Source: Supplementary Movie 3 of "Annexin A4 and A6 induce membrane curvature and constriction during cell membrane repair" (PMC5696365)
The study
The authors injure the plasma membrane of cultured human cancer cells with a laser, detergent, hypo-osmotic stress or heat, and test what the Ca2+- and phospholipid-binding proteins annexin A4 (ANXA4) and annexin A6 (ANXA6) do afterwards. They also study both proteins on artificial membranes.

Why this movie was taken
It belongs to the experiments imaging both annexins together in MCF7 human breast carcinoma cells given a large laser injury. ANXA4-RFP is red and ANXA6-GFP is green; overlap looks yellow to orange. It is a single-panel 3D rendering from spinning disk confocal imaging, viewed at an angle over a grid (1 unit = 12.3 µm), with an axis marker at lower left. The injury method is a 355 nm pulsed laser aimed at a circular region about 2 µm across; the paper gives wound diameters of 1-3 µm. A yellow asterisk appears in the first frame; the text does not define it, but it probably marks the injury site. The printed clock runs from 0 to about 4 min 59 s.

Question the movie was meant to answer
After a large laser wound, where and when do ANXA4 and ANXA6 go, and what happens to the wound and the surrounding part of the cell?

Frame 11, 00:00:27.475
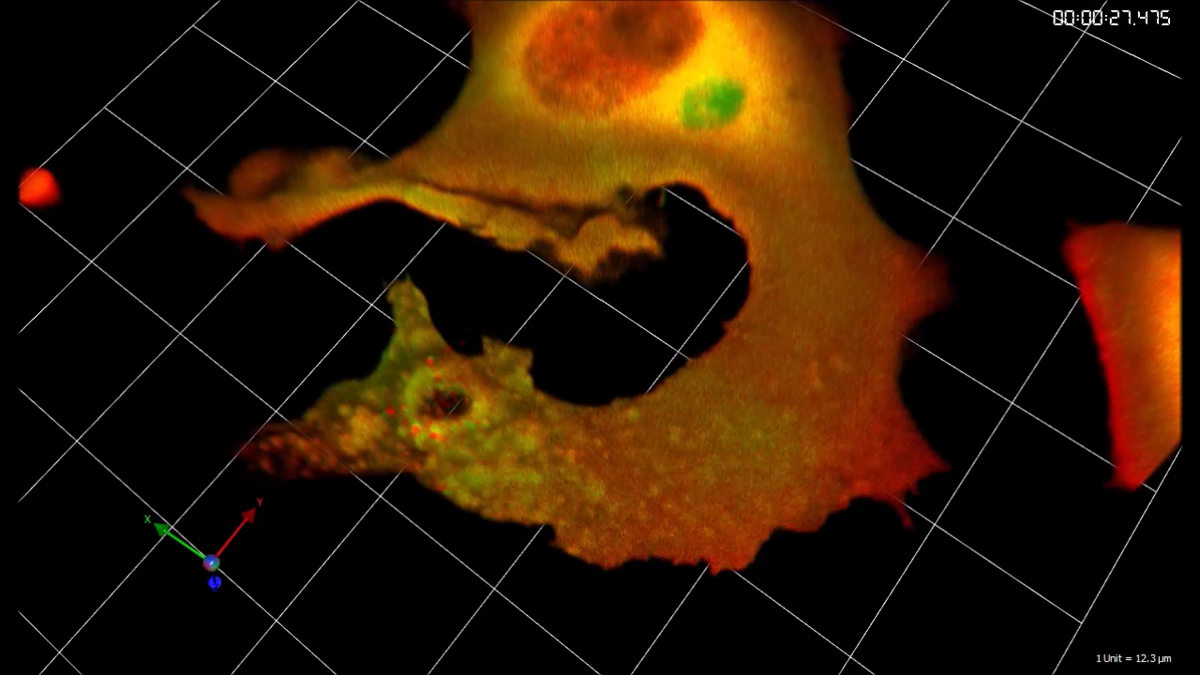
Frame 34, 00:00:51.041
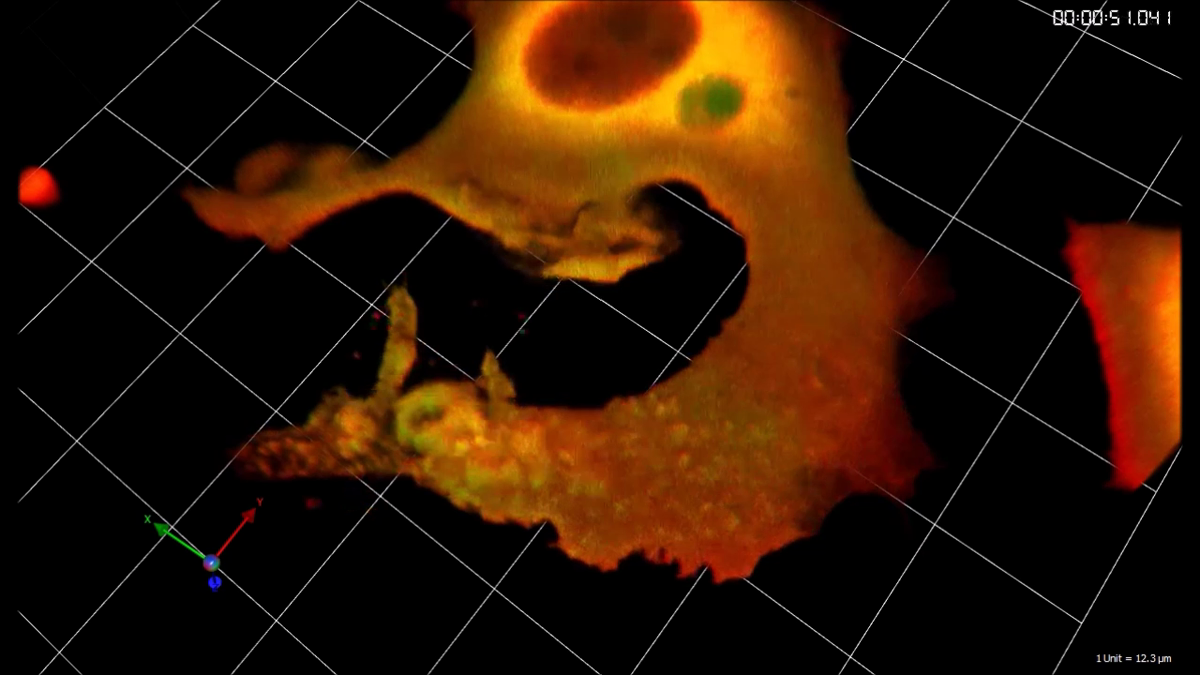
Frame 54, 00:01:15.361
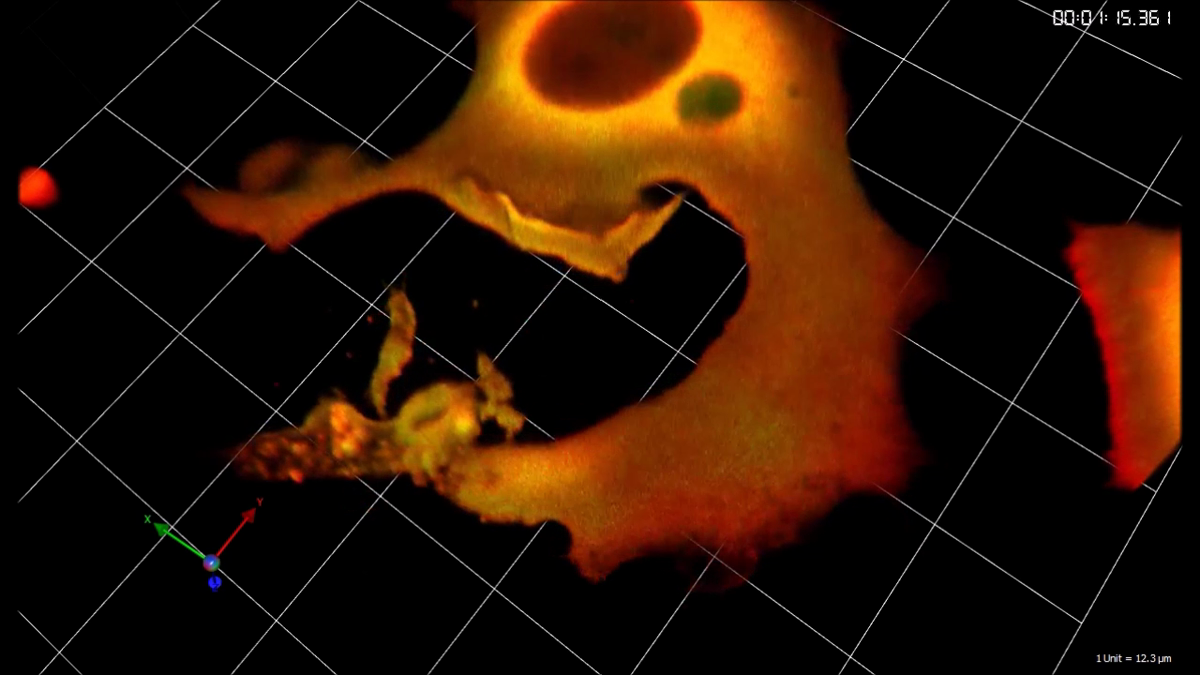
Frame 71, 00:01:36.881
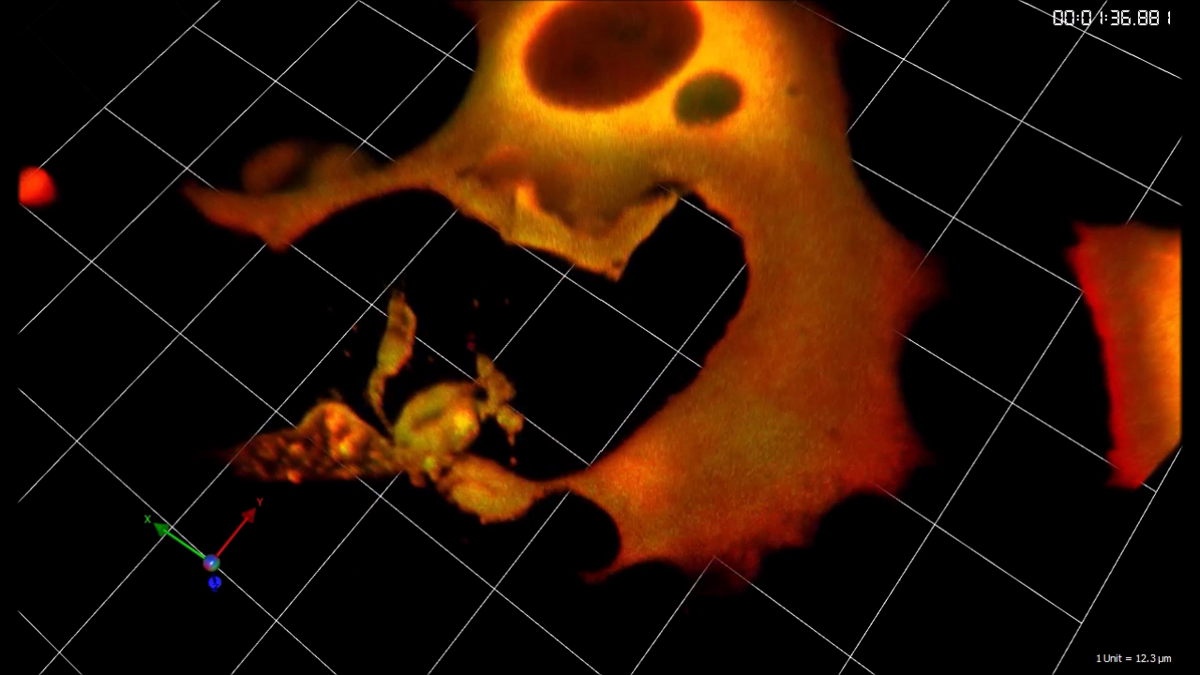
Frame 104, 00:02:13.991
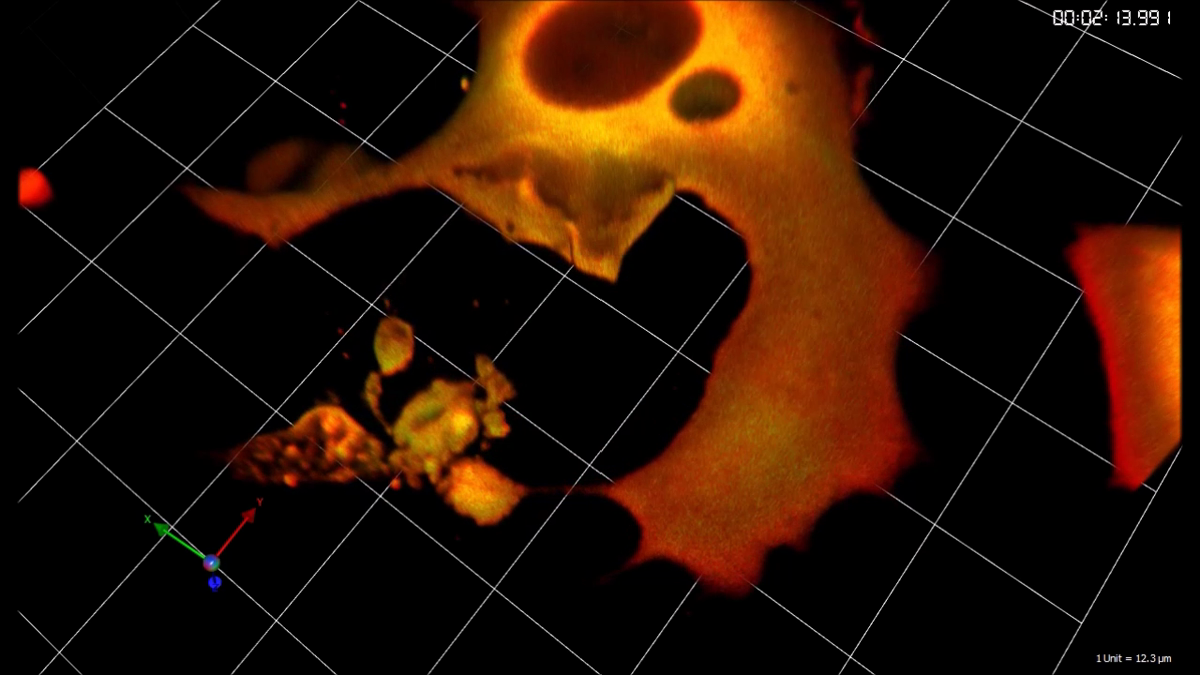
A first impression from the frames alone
Nuclear ANXA4 is lost after a remote wound and does not return when the cytosol recovers. Seen: the nucleus is clearly ANXA4-positive at frames 1-8, still so at 11-15, much darker by 29-36, and dark to the end, although the arm becomes diffuse again by frame 50. Established: Ca2+ can move nuclear ANXA4 to the nuclear envelope. Unexplained is the lack of reversal. Inference: lasting envelope binding, export, or perinuclear Ca2+ staying high longer than in the arm. The rendering cannot resolve an envelope pool well.

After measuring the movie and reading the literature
Distant wound empties annexin A4 from the nucleus
In both normal-annexin cells whose movies show it (2 of 2), annexin A4 signal faded from the nucleus within about a minute after a laser wound elsewhere in the cell and did not return before the movie ended, but the cause was not tested.

The cause could not be tested: there are no raw slices, envelope marker, inert nuclear protein or Ca2+ sensor. What can be counted is that 2 of 2 wild-type cells in the movies lose ANXA4-RFP from the nucleus after a wound elsewhere in the cell and do not regain it before filming ends.

In the main movie nuclear red is unchanged in the first two wounded images (24.3, 27.5 s), then falls with a time constant near 27 s from about 178 to 72 display units and stays low to 299 s. The neighbour cell's red is steady. The weaker ANXA6-GFP channel signal falls too, so the loss is not specific to ANXA4.

This is a rendered volume, so a veil of cytoplasm moving off the nucleus could mimic loss. Some of this probably happens: a mottled veil fades and a neighbouring green body dims on a similar timescale. But brightness difference between nucleoplasm and nucleolus, which an additive veil cannot create, falls by about half in red and fivefold in green and does not recover. It begins falling only after 34 s, so the earliest dimming may be veil.

In Movie 1 a second wild-type nucleus falls from 122 to 48 by 54 s while far cytoplasm dips and returns to its starting level. One trimer-deficient cell shows only a small, partly recovering dip relative to cytoplasm. One unmatched cell cannot establish a need for trimers.

The best explanation is Ca2+-driven capture by membranes at or near the nucleus with slow return. Relocation of nuclear annexin A4 to the nuclear membrane on raised Ca2+ is known, as summarised in PMC1087847; what is left as new is the remote-wound setting, time course and lack of return. Several results go against a simple envelope story: no separate rim, a darkening nuclear face, falling perinuclear green, and soma totals that do not show conserved transfer. Export or a transient leak remain open, and slow two-way pore diffusion alone does not explain the fast exit. Non-return within five minutes does not prove lasting binding.

The source paper shows this very cell in Supplementary Fig. 4b and a similar one in Fig. 2d, with no comment in the passages read. Other pictured cells have darker nuclei before wounding, so the behaviour may apply only to cells that start with nuclear annexin.

Decisive tests: raw slices with an envelope marker, an inert nuclear protein, a nuclear Ca2+ sensor, nuclear photobleaching, and matched wild-type and mutant cells.

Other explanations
1. Overlying cytoplasm thins or flows away, or cell height/focus shifts: contributes, and about 22% as main cause. FOR: mottled veil over the left nucleus fades; a green body next to the nucleus loses green on a similar timescale (183 to 57 by frame 60) while its red rises then falls, and starts falling in the first wounded image; projected nuclear area grows 14.0k to 15.7k px. AGAINST: nucleolar contrast collapses. A non-additive (opacity) rendering would weaken that test; raw slices would settle it and are not available.
2. Ca2+-stimulated export, or transient envelope leak then resealing: about 18%. FOR: no rim resolved; red and green both leave. AGAINST: no leak site seen; TrimMut nucleus (1 cell) largely kept its signal. Inert nuclear marker needed, not available.
3. Bleaching or display drift: under 3% as main cause. Neighbour red is steady; its green drift (-18%) is far smaller than nuclear green (-79%).
4. Nuclear Ca2+ staying high longer than in the arm: cannot be separated from slow return without a sensor; about 2% as a separate main cause.

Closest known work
Nearest opened: PMC1087847 (passages). Its discussion summarises Barwise and Walker 1996: A1, A4 and A5 are concentrated in fibroblast nuclei and raised intracellular Ca2+ relocates them to the nuclear membrane; A7 moves likewise in C6 cells. Same: nuclear A4 changes place on Ca2+. Left as new: focal remote wound as the setting, a time course, and no return within 5 min (one cell) or 54 s (one cell). Primary 1996 paper not opened, so even these may be covered there.
PMC5696365 (source, passages opened): pictures show it, text found is silent.
PMC9527316 and PMC6802926 (searched for nuclear terms, no match): annexins in wound repair.
PMC10988696 (passages): ANXA4 FRET with S100A11, no matching nuclear loss in the passages seen.
PMC4202160 and PMC9266233 (passages): nothing matching.
Remembered leads not found here: live-cell annexin A4 self-association work and a 1996 report on nuclear Ca2+ and annexins IV and V.

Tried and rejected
Bleaching as main cause (neighbour red steady). A separate red rim at the nuclear edge: not found; saturation limits the test. Arm puncta variance as a clock for cytosolic recovery: weak in red, partial return in green, so the claim that the nucleus lags a recovered arm rests on appearance in the main movie and on the measured far cytoplasm in Movie 1. Texture over the nucleus as an overlay measure: no clear trend, which neither supports nor excludes the veil. Nuclear area at frame 205 (20.6k px) discarded as a threshold merge. Conserved nucleus-to-cytoplasm transfer: not demonstrated. Ten literature searches found no report of nuclear annexin loss after a remote laser wound; weak evidence of absence.

